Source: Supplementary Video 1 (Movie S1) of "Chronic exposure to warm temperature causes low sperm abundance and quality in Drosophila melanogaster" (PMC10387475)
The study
The authors keep adult male flies at 18, 25 (control) or 29 °C for up to 20 days and examine spermatogenesis, sperm and fertility.

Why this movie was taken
It is the 18 °C, 20-day example in a set of three, one per temperature. Males were w*; ProtB-GFP; dj-GFP, whose sperm carry GFP (green) in the nuclei (Protamine B) and tails (Don Juan). Young virgin y w females were placed with them for the last three days, at 29 °C. Female sperm storage organs were then freshly dissected into Grace's medium and filmed at once on a fluorescence zoom microscope. Single panel, green channel only. Arrows: the two spermathecae; asterisk: the seminal receptacle. Other dim green structures are not identified. The printed clock appears to run from -3.297 to 18.797 s over 68 frames, about 0.33 s apart. Scale bar 100 µm.

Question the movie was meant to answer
What can be seen of GFP-labelled sperm and their motility in the marked storage organs of females paired with these males?

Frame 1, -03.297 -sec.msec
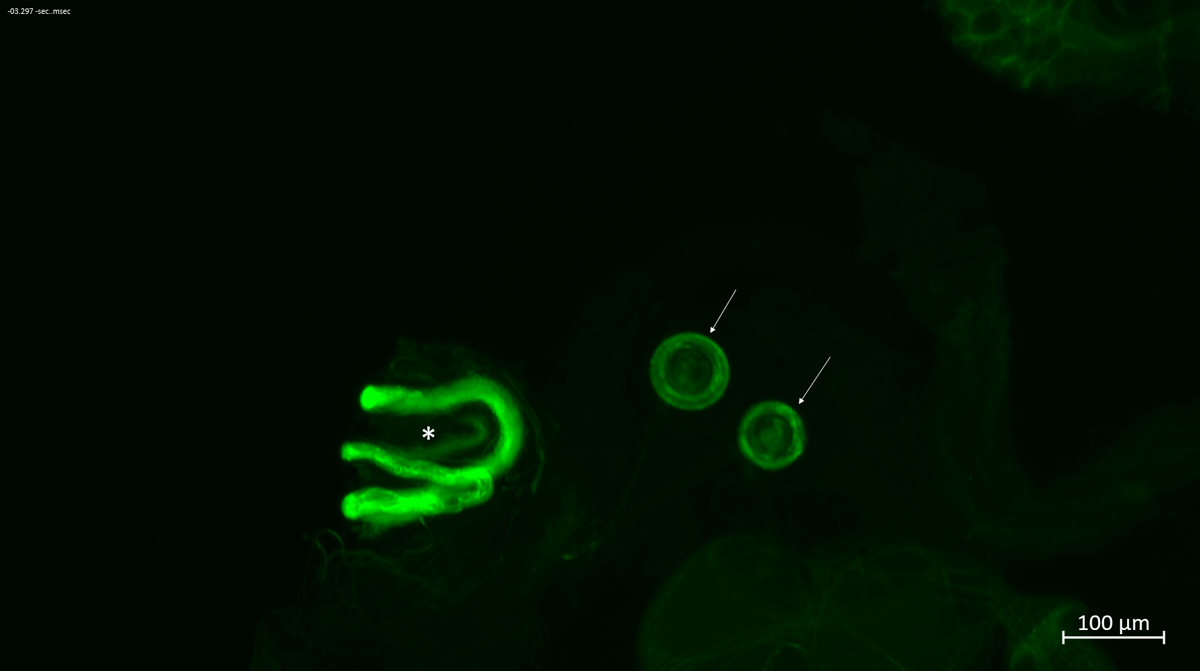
This female's seminal receptacle is packed with sperm, so at least one male kept at 18 °C for 20 days has mated, transferred sperm and had them stored. The y w female should carry no GFP transgene, so strong fibrous GFP inside her tract reports the male's sperm, with Don Juan marking the tails and Protamine B the nuclei. From other work, Drosophila sperm are nearly 2 mm long; after mating they move from the uterus into the receptacle, a coiled, blind-ended tube about 2 mm long that holds most stored sperm and is the main source for fertilisation, and into two cuticle-lined spermathecae, which hold fewer (PMC10847118).

Here GFP fills the receptacle's folds, with fine wavy strands in the lower loops that fit bundled tails; single heads cannot be picked out. An inner fold is much fainter, holding fewer sperm or lying out of focus. Each spermatheca shows a broad bright ring around a dimmer core. The duct is known to push into the capsule as an introvert (PMC7137968), so the core is probably that introvert and the ring sperm coiled round it. Cuticle glow probably adds little: in the study's companion movie from 29 °C males, a spermatheca reported to hold fewer than ten sperm shows only a faint rim beside its bright, filled partner.

The movie now tests whether these sperm beat. One frame shows storage, not motility, and sperm held still could look the same.

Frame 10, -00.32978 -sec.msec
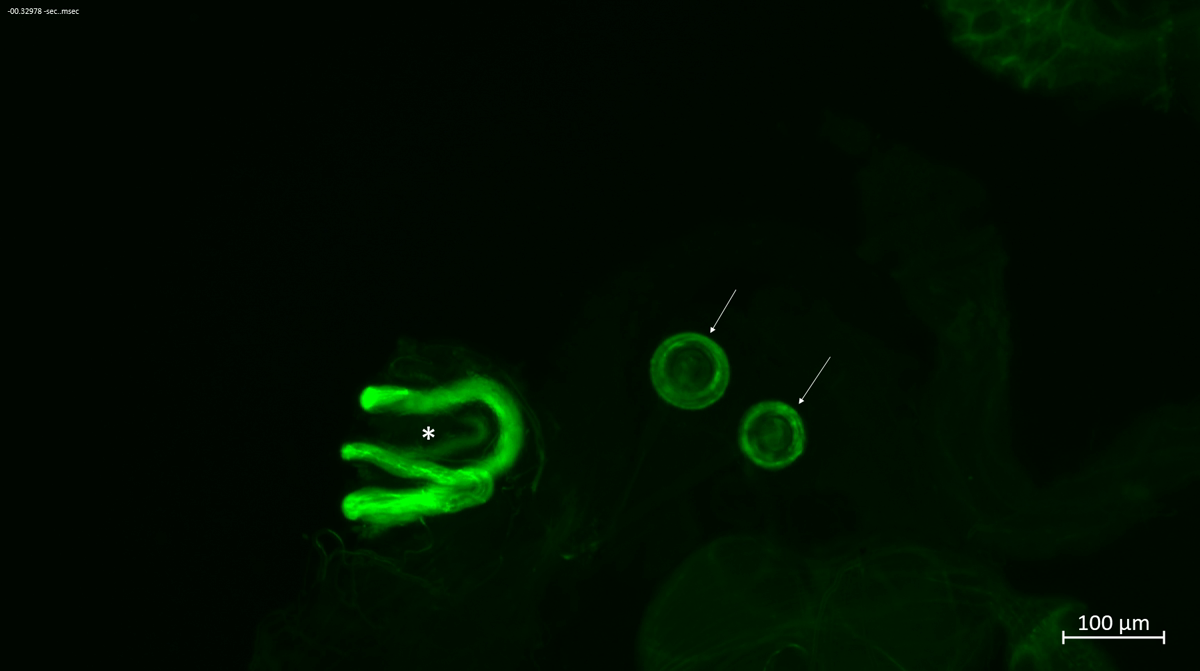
The stored sperm are moving: over about 3 s, bundles of Don Juan-marked tails rearrange inside the receptacle while the tube holds its shape and place. Coiled, wavy strands in the middle limb give way to straighter, lengthwise ones, while loops still round the shared lower bend. In the upper limb, the dense mass at the end is wedge-shaped throughout, but its straight edge brightens as tails line up along it. The faint fibres around the organ stay put and equally sharp, which argues against drift or refocusing, and the steady outline argues against contraction of the receptacle's muscle as the main cause.

Tail beating, driven by axonemal dynein, is therefore the likeliest source, with neighbouring tails probably shifting together because they are so tightly packed. The fine pattern is almost wholly new after each 0.33 s step, so this sampling is too slow to measure beat frequency.

In the larger spermatheca, strands in the broad ring also rearrange: an arc on the inner side of the ring fades and another brightens elsewhere, while the dimmer core and outer wall barely change. Sperm coiled round the introvert are therefore probably beating too. The smaller spermatheca changes less clearly.

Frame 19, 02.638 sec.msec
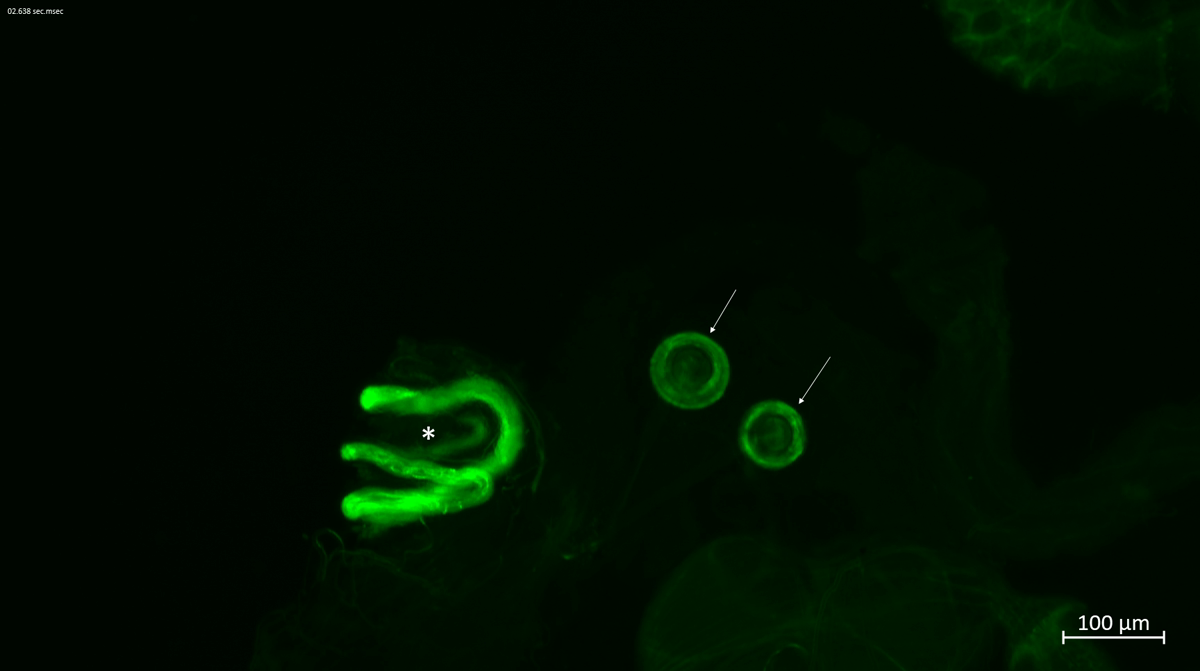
The stored sperm keep beating through another 3 s with no visible net movement along the receptacle, so the packed mass appears to churn in place; the pattern changes too fast between frames to follow any slow drift of individual sperm. In the two lower loops the lengthwise strands seen earlier break up into short, bright dashes by their shared bend and along the middle limb, and similar dashes come and go over the interval. They may be needle-shaped, Protamine B-marked nuclei turning into focus, or short stretches of tail curving through the focal plane; with both markers in GFP, the frames cannot separate these. The wedge in the upper limb stays in place while its bright edge dims and partly returns, so its overall form is probably set by how the tube folds there, and only the tails along its edge rearrange.

In the larger spermatheca, bright arcs shift around the inner side of the ring while the core and outline stay fixed. Cuticle autofluorescence should not redistribute like this, so moving sperm are the best explanation.

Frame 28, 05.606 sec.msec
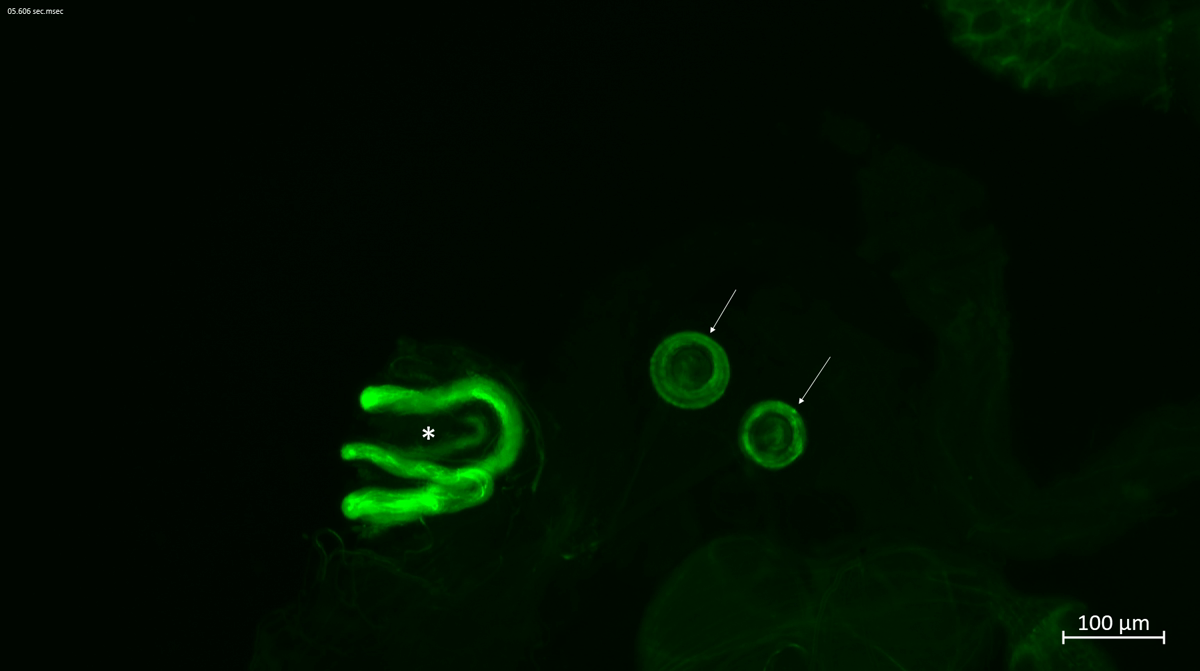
The sperm are still beating about 9 s into the recording, and the churning now shows clearly in the large upper bend, which had looked mostly smooth. Over the last second or so, a bright strand forms along the inner side of that bend, probably a bundle of Don Juan-marked tails gathering there or swinging into focus. At the shared lower bend most of the short dashes give way to strands that curve round the turn again, and in the lowest limb fine strands flicker within a dense block whose abrupt edge has kept its place since the start. That fixed edge is probably a feature of the folded tube, such as an overlap with a deeper loop, rather than tails bunching. Around it the pack keeps passing between aligned and broken-up arrangements, as expected if long, crowded tails bend together and push on their neighbours. The tube's outline and the faint inner fold barely change, so there is still no sign of sperm emptying or advancing.

In the larger spermatheca, strands in the ring keep rearranging round a steady core. In the smaller one, curved signal in the centre becomes more distinct, but the capsule itself creeps about 1 µm over the recording so far, so this alone does not show motility there.

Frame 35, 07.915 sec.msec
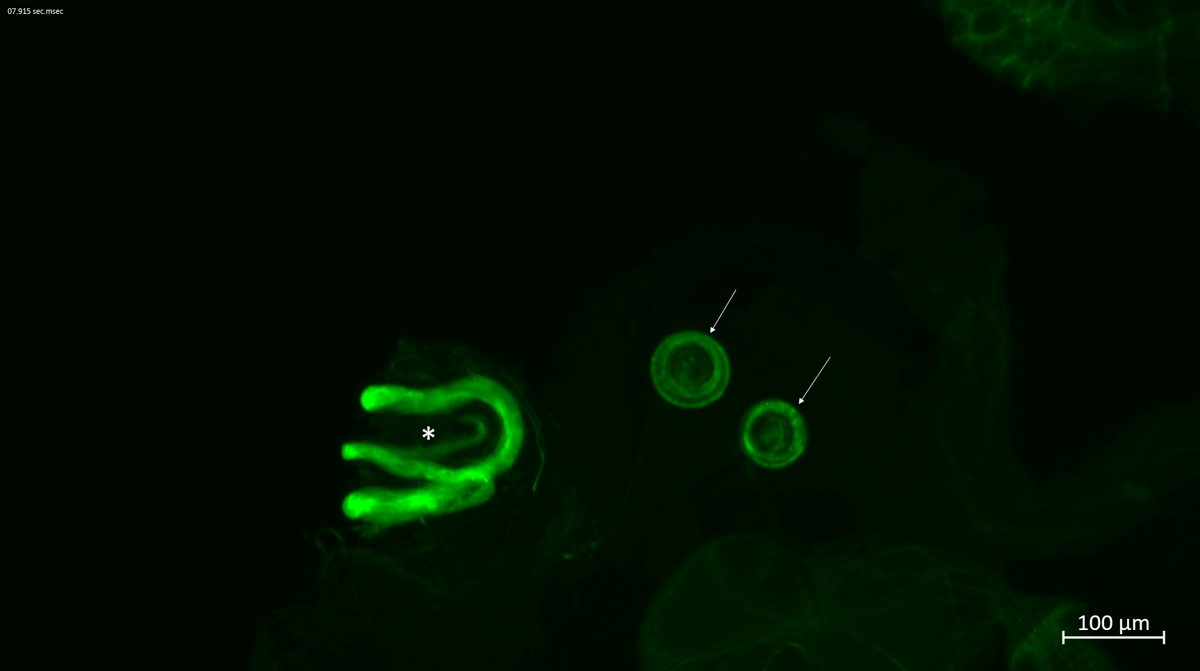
The sperm keep beating, but a single shift in depth part-way through this interval, either refocusing or the dissected tissue settling, changes which tails are in view. In the first second focus is steady, and the bundle of Don Juan-marked tails along the inner side of the upper bend breaks up while its brightest part moves further round the curve within about 0.7 s, as expected of tails bending and pushing on one another.

At about 6.9 s the shift comes and is complete within about 0.7 s. The strands at the shared lower bend blur into a smooth mass, while the fibre beside the organ abruptly sharpens and the tip of the faint inner fold becomes slightly clearer; fine fibres below the lowest limb blur. Tails going still would not refocus those neighbours, so the smoothing is not evidence of sperm slowing. Once the view settles, the fibre stays equally sharp while bright patches along the large bend still change from frame to frame, so the beating has continued.

The spermathecal rings also look crisper after the shift, so the new detail itself adds little to the case for sperm there, though strands in the larger ring keep changing afterwards. The receptacle remains full, with no sign of release.

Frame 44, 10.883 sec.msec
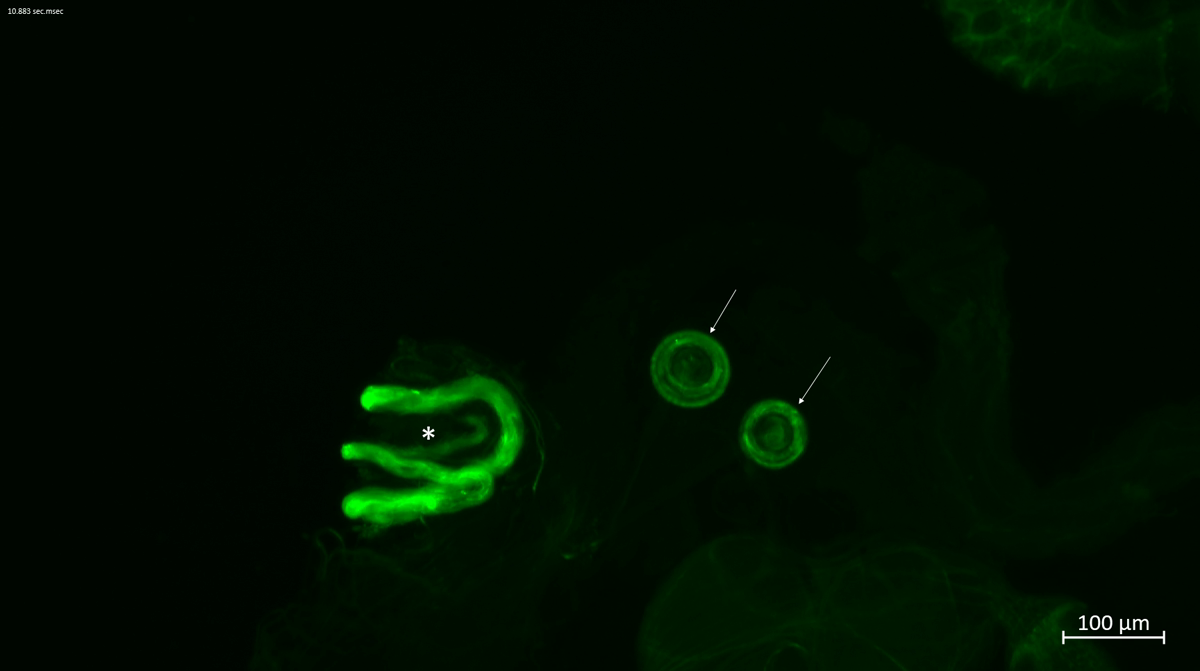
The sperm are still beating 14 s into the recording, and with focus steady the motility evidence is strong again: the fibre beside the receptacle keeps its place and sharpness while the tails within rearrange. A bright bundle along the inner side of the large bend forms and disperses within about a second, and short strands mark that bend by the end. Looped strands return at the shared lower bend, confirming that their earlier smoothing was not lasting stillness. In the lowest limb the dense block keeps its place, while strands within and beyond it change from frame to frame.

A short, intense streak of roughly 7 µm flashes along the edge of the upper limb at 10.883 s, having been absent 0.33 s before. That is near the length of a needle-shaped sperm nucleus, so it may be a Protamine B-marked head, though a tail bend could look alike.

In the larger spermatheca a bright spot flares in the ring in this same frame, and the ring's strands shift round a core that stays constant. With no focus change to explain it, this is good evidence for moving sperm there; bright spots in the smaller ring change more slowly. The receptacle shows no emptying.

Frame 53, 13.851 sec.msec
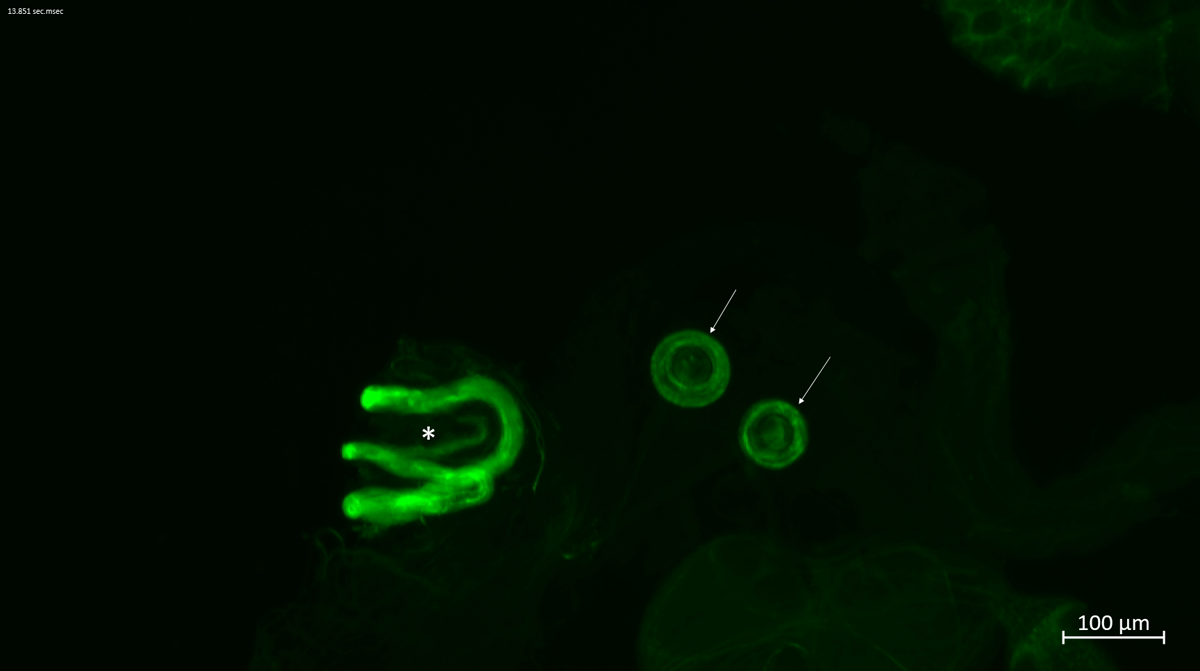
The sperm are still beating 17 s into the recording, and the tail packing changes throughout the receptacle while the fibre beside it holds its place and sharpness. Finer strands and short bright streaks open up beside the dense block in the lowest limb, while looped strands again outline the shared lower bend. In the large bend, a strong inner bundle of Don Juan-marked tails brightens early, disperses, returns more weakly and fades again, so neighbouring tails probably come together only briefly. Part-way through, at about 12.5 s, the faint inner fold briefly turns clumpy, with bright spots that last about one frame, so it too probably holds moving sperm.

The short streak on the upper limb fades within about 0.7 s. A Protamine B-marked nucleus carried out of focus and a tail bend relaxing would both do this, so its identity stays open.

In the larger spermatheca, the bright spot in the ring is gone within about 0.33 s, and in the smaller one a short curled strand appears at the ring's edge at about 13 s and has gone by the end. With focus steady, these brief changes make moving sperm the best explanation in both. The receptacle shows no emptying.

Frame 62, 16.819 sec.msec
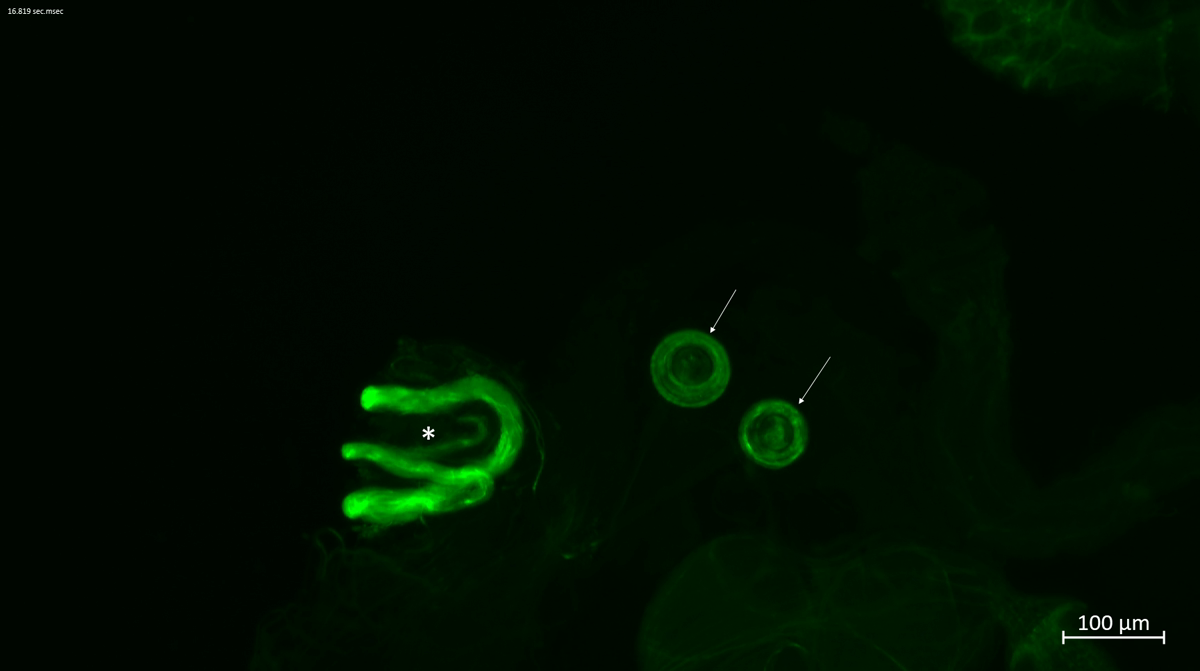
The sperm are still beating 20 s into the recording, with no sign that the churning is running down since it began. In the large bend, Don Juan-marked tails gather again along the inner side and end as a broad, lengthwise bundle. At the shared lower bend, the loops blur, break into short dashes, then re-form as smoother strands rounding the turn, while tails in the lowest limb swing into long, gently curved bundles. The fibre beside the organ stays sharp, so a focus change is unlikely to explain all this.

A short bright streak appears in the upper limb and is gone within about 0.7 s, again either a nucleus or a bending tail. The faint inner fold shows small bright spots twice, at about 15.5 s and again now, each roughly doubling the local signal; it therefore probably holds moving sperm, though depth may still account for some of its dimness.

Signal inside the smaller spermatheca keeps changing shape within a nearly fixed wall, and a compact bright spot comes and goes on its ring, consistent with moving sperm there. The receptacle stays full, so this is motility within storage, not release.

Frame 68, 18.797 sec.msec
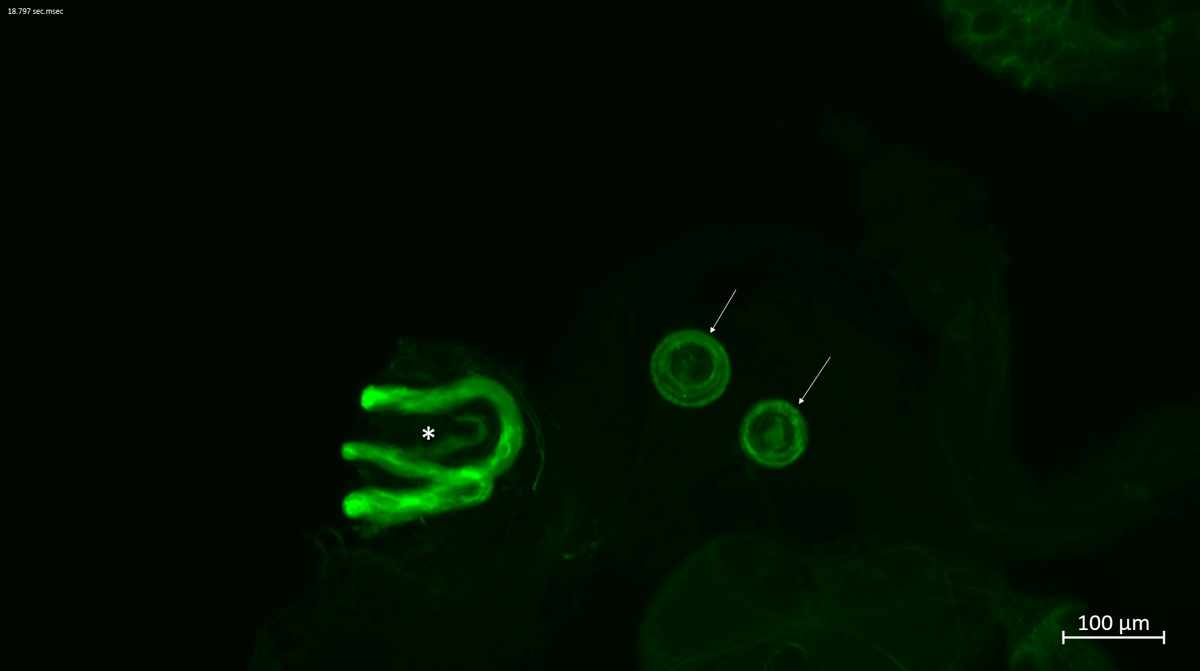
The sperm are still beating when the recording ends, about 22 s after it began, and the receptacle's outline is as full as at the start. Its GFP has dimmed gradually, by about a tenth to a quarter depending on the limb, with no sperm seen leaving, so photobleaching is the likeliest cause. The broad bundle of Don Juan-marked tails in the large bend loosens into a smoother mass, leaving a small bright loop lower on the curve, probably a tail bent back on itself. At the shared lower bend, short dashes appear within about a second, then give way to looped strands. The wedge at the end of the upper limb is still in place, with tails shifting along its slanted edge. The fibre beside the organ stays sharp throughout.

The small spot in the inner fold has faded, which fits moving sperm there. In the larger spermatheca a compact bright point appears within one frame at the end, possibly a Protamine B-marked head, and strands in its ring keep shifting round a steady core. Motile sperm are well supported there and likely in the smaller spermatheca.

This female therefore holds abundant motile sperm from males kept at 18 °C. The movie does not test fertilising ability, and one female cannot show the effect of temperature.

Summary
Drosophila females store sperm in a coiled seminal receptacle and two spermathecae. Here the receptacle is packed with GFP-labelled sperm from the start (-3.297 s), so mating, transfer and storage had already succeeded. Over about 22 s the Don Juan-marked tails keep rearranging inside a tube that holds its shape, and the fine pattern is almost wholly new after each 0.33 s step. By -0.33 s coiled strands in the middle limb have straightened, by 2.638 s they break into short dashes, and from about 5.6 s bundles repeatedly form and disperse in the large bend. One depth shift at about 6.9 s smooths the lower bend, but looped strands return by 10.883 s in the new focal plane and churning continues to 18.797 s without obvious decline. Dynein-driven beating, known from other work to move sperm tails, is the likeliest cause, with crowded tails probably pushing one another into brief shared alignments. The receptacle neither empties nor visibly passes sperm along. In the larger spermatheca, strands in a broad ring rearrange round a core that stays constant, as expected of sperm coiled round the introvert; the smaller one shows briefer, less certain changes.

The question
The receptacle holds abundant sperm, and they are motile throughout. The movie answers this part clearly: -3.297 s shows the filling, while 2.638, 13.851 and 18.797 s show different tail arrangements in an almost unchanged tube. The change around 7 s is weaker evidence because focus shifted. The spermathecae also hold moving sperm. This is well supported in the larger one, where the ring's signal fluctuates by about 7% from moment to moment against 1-2% in its core, and spots flash for a single frame (10.883 s). It is likely in the smaller one, where brief strands and spots appear, although that capsule also creeps about 2 µm. This agrees with the authors' description of normal motility in all three organs. Beat frequency, the fraction of moving sperm and fertilising ability cannot be read. One female, without the other temperatures, shows no temperature effect, and the pairing itself was at 29 °C.

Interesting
First, lasting form and fast motion coexist: the wedge at the end of the upper limb and the dense block in the lowest limb keep their places throughout, while the tails within them change between frames. The tube's folds and overlaps probably set these shapes and the beating sperm refill them. I am sure of the persistence, less sure of the cause. Faster confocal imaging with differently coloured heads and tails, in full and sparsely filled receptacles, could test it.

Second, the inner fold stays much fainter than its neighbours, even after the depth shift, yet shows brief bright spots at about 12.5, 15.5 and 16.8 s. It probably holds moving sperm, perhaps fewer, suggesting uneven filling along the tube. My confidence in the motion is good, and in the number moderate to low, because depth also matters. Three-dimensional head counts along the uncoiled receptacle would test it.

Third, the spermathecae are dimmer than the receptacle. This could reflect fewer stored sperm, as known from other work (PMC10847118), or cuticle blocking GFP. Wall autofluorescence alone is unlikely to make the rings, because a nearly empty spermatheca in the study's 29 °C movie shows only a faint rim. Counting Protamine B-marked heads after opening the capsules, with virgin females as a background control, would settle the numbers.

